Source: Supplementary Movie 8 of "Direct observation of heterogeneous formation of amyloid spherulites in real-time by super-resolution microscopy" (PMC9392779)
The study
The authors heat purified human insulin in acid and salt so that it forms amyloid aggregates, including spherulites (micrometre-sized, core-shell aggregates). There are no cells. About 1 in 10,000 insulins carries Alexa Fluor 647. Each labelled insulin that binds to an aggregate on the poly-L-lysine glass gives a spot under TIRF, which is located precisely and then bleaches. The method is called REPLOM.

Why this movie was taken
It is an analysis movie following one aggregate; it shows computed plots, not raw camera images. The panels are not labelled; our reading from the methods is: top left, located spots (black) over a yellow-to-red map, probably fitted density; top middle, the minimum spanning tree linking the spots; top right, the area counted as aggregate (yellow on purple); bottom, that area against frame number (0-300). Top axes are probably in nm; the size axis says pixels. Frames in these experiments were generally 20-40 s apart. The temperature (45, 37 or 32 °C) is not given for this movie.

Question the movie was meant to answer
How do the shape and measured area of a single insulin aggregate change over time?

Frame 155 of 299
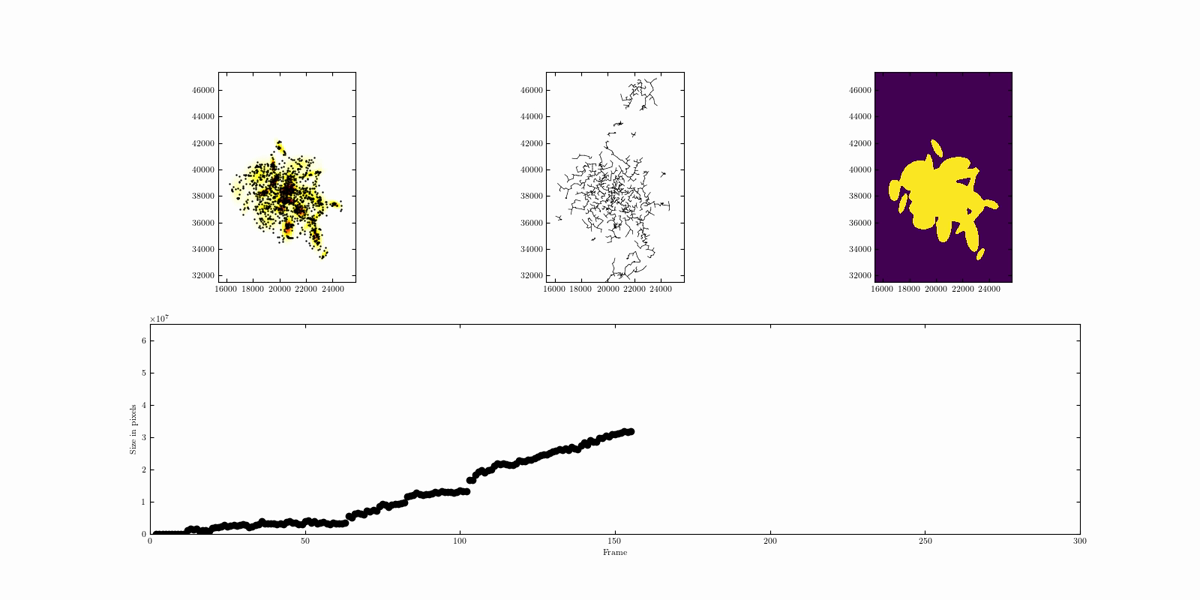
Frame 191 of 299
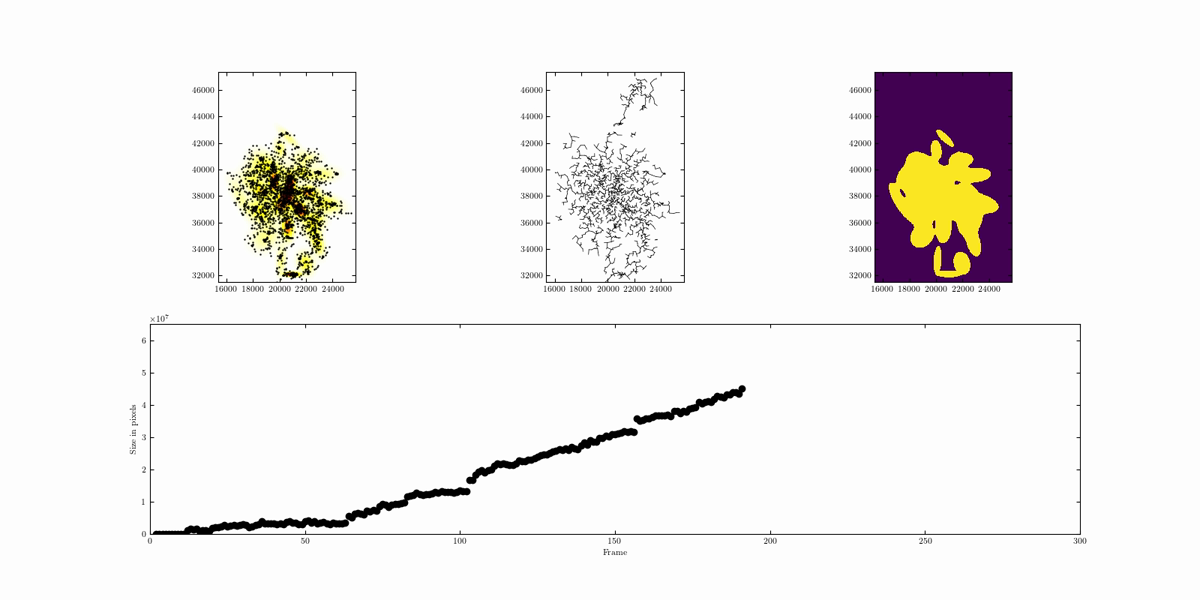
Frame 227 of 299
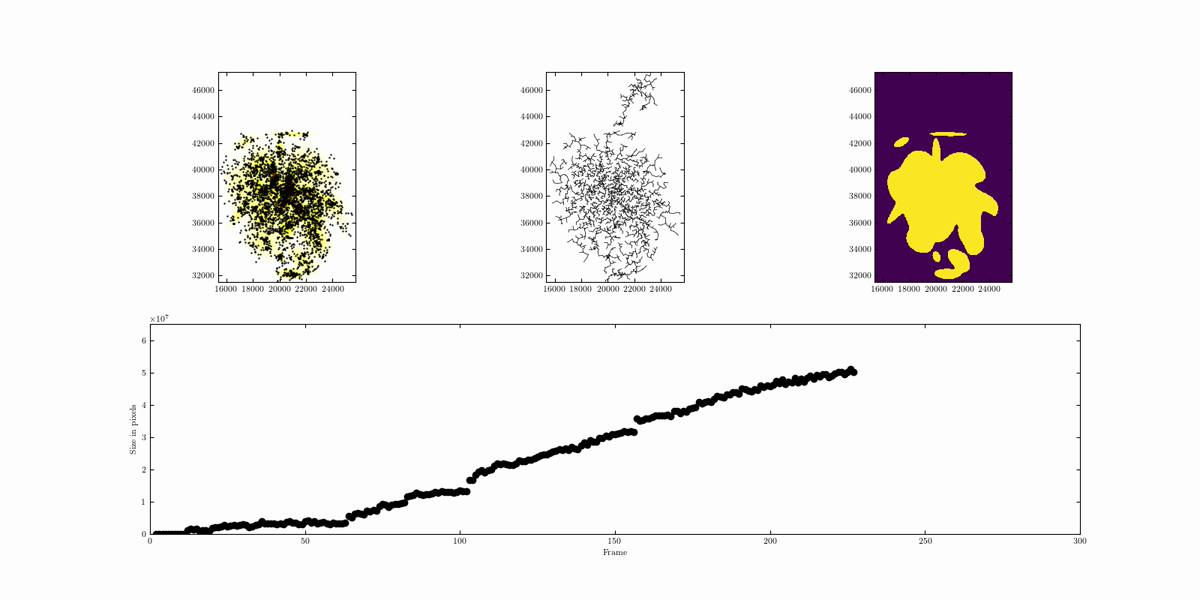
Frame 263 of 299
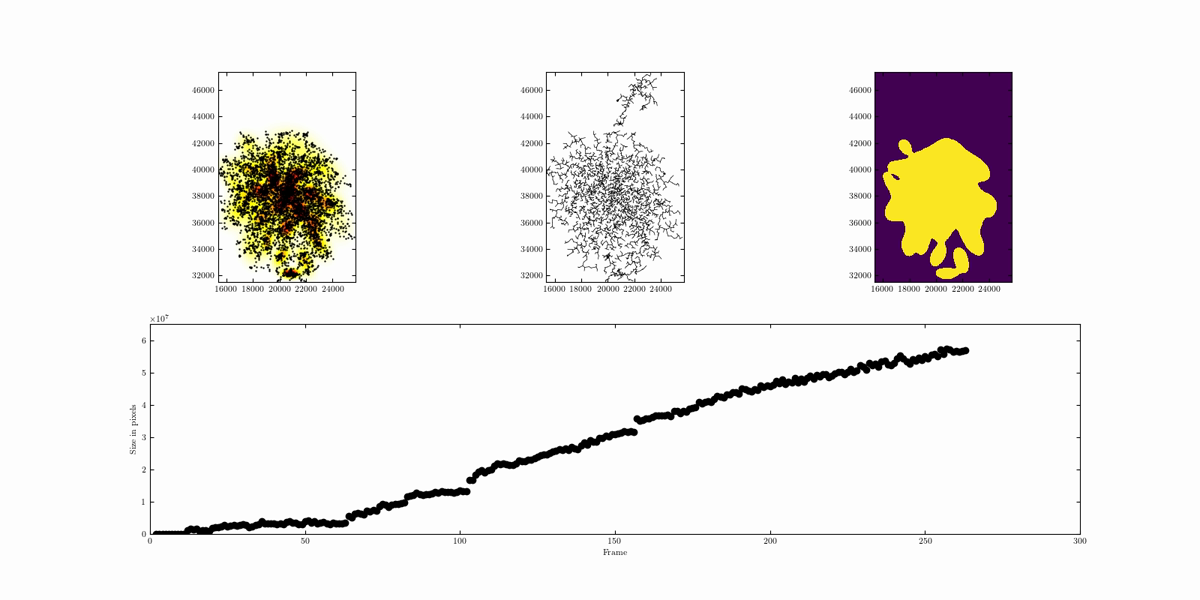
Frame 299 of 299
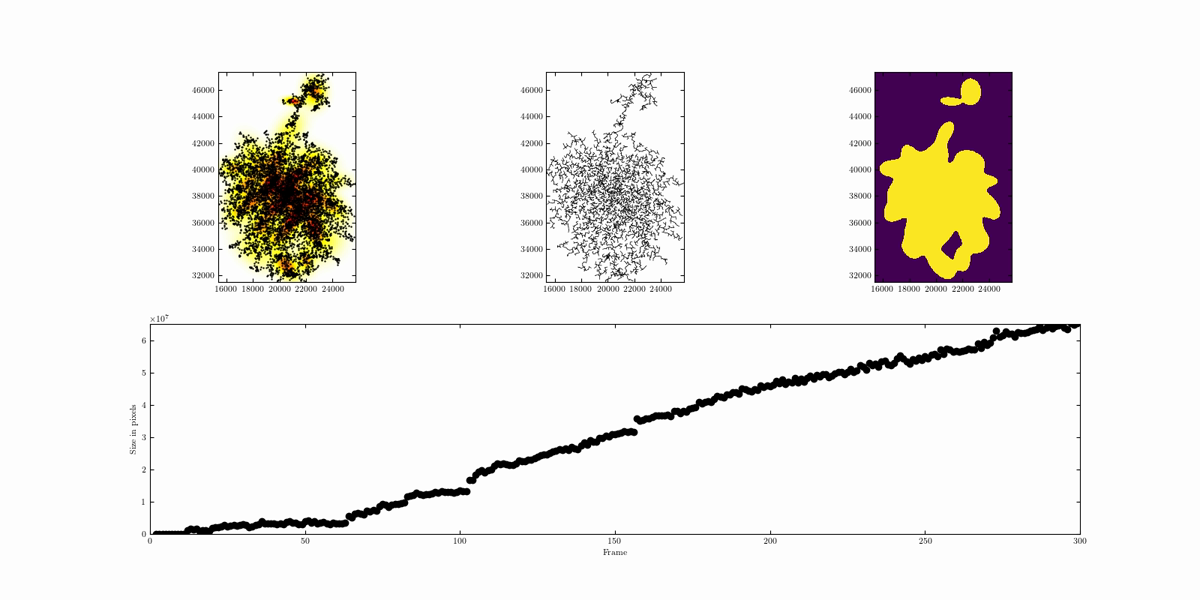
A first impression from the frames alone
Sparse outposts mark nearly the final width early, and later growth mostly fills in behind them. Seen: an islet above the body is present from about frame 126, one on the right by 134 and one on the left by 142. By frame 150 the counted pieces already span roughly 8 µm across (if axes are nm). At frame 299 the span is only about 8.5-9 µm, and the main dome barely passes the level of the first upper islet. Meanwhile, counted area roughly doubles from about 3.1 to 6.5 × 10⁷, with perhaps 0.8 × 10⁷ of that from newly linked neighbours. Inference: insulin may first extend sparse fibrils or seed nearby sites, then thicken and branch between them, so counted area tracks infilling rather than a moving front. This reframes the late slowdown, because the outer reach may have slowed before the area did. Sparse labelling could also make a continuous rim look like islets.

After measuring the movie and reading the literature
Insulin aggregate spreads and fills in together
In this insulin aggregate, and in four others filmed the same way, the outer reach was far from final when the measured area was half-grown, so the edge spreads while the inside fills in, and mostly infilling is seen only late on.

Two tests could not be run: tracking rim spots that the clustering may have discarded, and separating lateral infill from thickening in depth. Frames 250-299 also go against a simple moving edge.

The first reader saw islets around an insulin spherulite and proposed that sparse outposts set the final width by mid-movie, with later growth filling in behind. The mask description is right: 3-4 pieces at frames 126-150, width 8.5 µm at 150 and 9.1 µm at 299 while area doubled.

The mask is a poor guide to reach. It keeps only areas above the average density of a mixture fit. In 156 of 161 frames with a broken mask, the counted spots formed one group at the authors' 400 nm link. That is largely the authors' own rule: at 300 nm the spots split in 173 of 174 frames, so separate rim seeds are not excluded. Simulated smooth clouds showed mask width falling below spot width as spots became dense, but did not reproduce the early islets.

The spots show that reach was not final at 150. With equal-number subsampling, median, 90th and 99th percentile radii grew from 1.82, 3.07 and 3.96 µm to 2.84, 4.40 and 5.21 µm. Reach increased in 11 of 11 sectors, by over 1 µm in 9. Hull area at 150 was 56% of final. The early width came from side spurs. Infilling is nevertheless real: density rose at every radius, and 64% of later dark pixels fell inside the frame-150 hull.

In 4 of 4 other movies, three isotropic and one anisotropic, hull was only 38-46% of final at about half of final mask area. Early final reach is therefore not a general feature of the five movies counted.

A weaker form of the idea survives. After frame 250, 98% of new dark pixels landed inside the hull, and only 3 of 11 sectors gained more than 300 nm. Three of four other movies were similar in their last quarter; Movie 5 was not. Whether growth at the edge truly stops, or sparse rim spots are cut by the whole-movie clustering, is about even. The published inset suggests late spots further out, but upper-left sectors stall short of the window top.

The paper shows this aggregate in Supplementary Fig. 11b, describes a dense core with a sparse corona, and in Supplementary Fig. 10 compares area estimators with cumulative count for another aggregate. What remains new is a modest radial re-analysis. Seen: spots spread and densify. Untested: cause, depth and physical continuity.

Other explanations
1. Sparse scaffold reaches final size by 150, then infill only: about 5%. For: early side spurs; 64% of later pixels inside the hull. Against: hull 56% of final at 150; 11 of 11 sectors advance.
2. A weaker form, infill dominating after about frame 250: about 45% as biology. For: 98% inside hull, flat r99; same late pattern in 3 of 4 other movies. Against, or confounded: whole-movie clustering removes long (sparse) edges, so late rim spots may be dropped; spots reach the left and right window edges by 250; the published inset, about 12.4 µm wide by my scale-bar reading, shows late spots beyond about 10.2 µm (approximate). But upper-left sectors also stall, short of the window top, so window cropping alone cannot explain it.
3. Truncation by that clustering step causes the late stall: about 45%. Not testable without the raw localizations.
4. Early outposts are background adsorption: about 25% as a contributor. For: isolated early spots around the aggregate in the inset. Against: no tree ink at 5-5.8 µm until after 175.
5. Interior arrivals reflect thickening in depth: cannot tell from 2D data.
6. Physically separate rim seeds within 300-400 nm gaps: cannot be excluded at this labelling.

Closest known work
PMC9392779 (opened; Supplementary Fig. 10): same data; dense core, sparse corona, space-filling branching and area-versus-count comparison. Left over: edge advance versus infill measured by radius, and mask width compared with spot reach; a modest re-analysis.
PMC12079458 (opened in passages): same method with betaine/proline; isotropic and anisotropic area growth, and small aggregates that stop growing. No front-versus-infill analysis in the passages read.
PMC10897458 SEMORE (abstract only): later segmentation and kinetic fingerprinting tool; not opened.
PMC12080467 (abstract only): secondary crystallization behind growing polymer spherulites; a similar idea in another material.

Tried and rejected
Raw percentiles contaminated by tick marks and by the upper neighbour were replaced by a check. Dot overlap handled by -ln(1-coverage) and tree ink; the frame-150 to 299 percentile result holds at two darkness thresholds. Mixture simulation at the stated component number over-fragmented. The first version called the finding an artefact and claimed single-component spots from six frames; testing 174 frames showed this holds at 400 nm only, so that claim is narrowed. The component test does detect separation: it finds 7 and 8 pieces in the tree panel at 126 and 150. Window cropping as the full cause of the late stall was dropped because upper-left sectors stall short of the window top. Not run because the data are not supplied: raw localizations, denser labelling, electron microscopy, 3D positions.

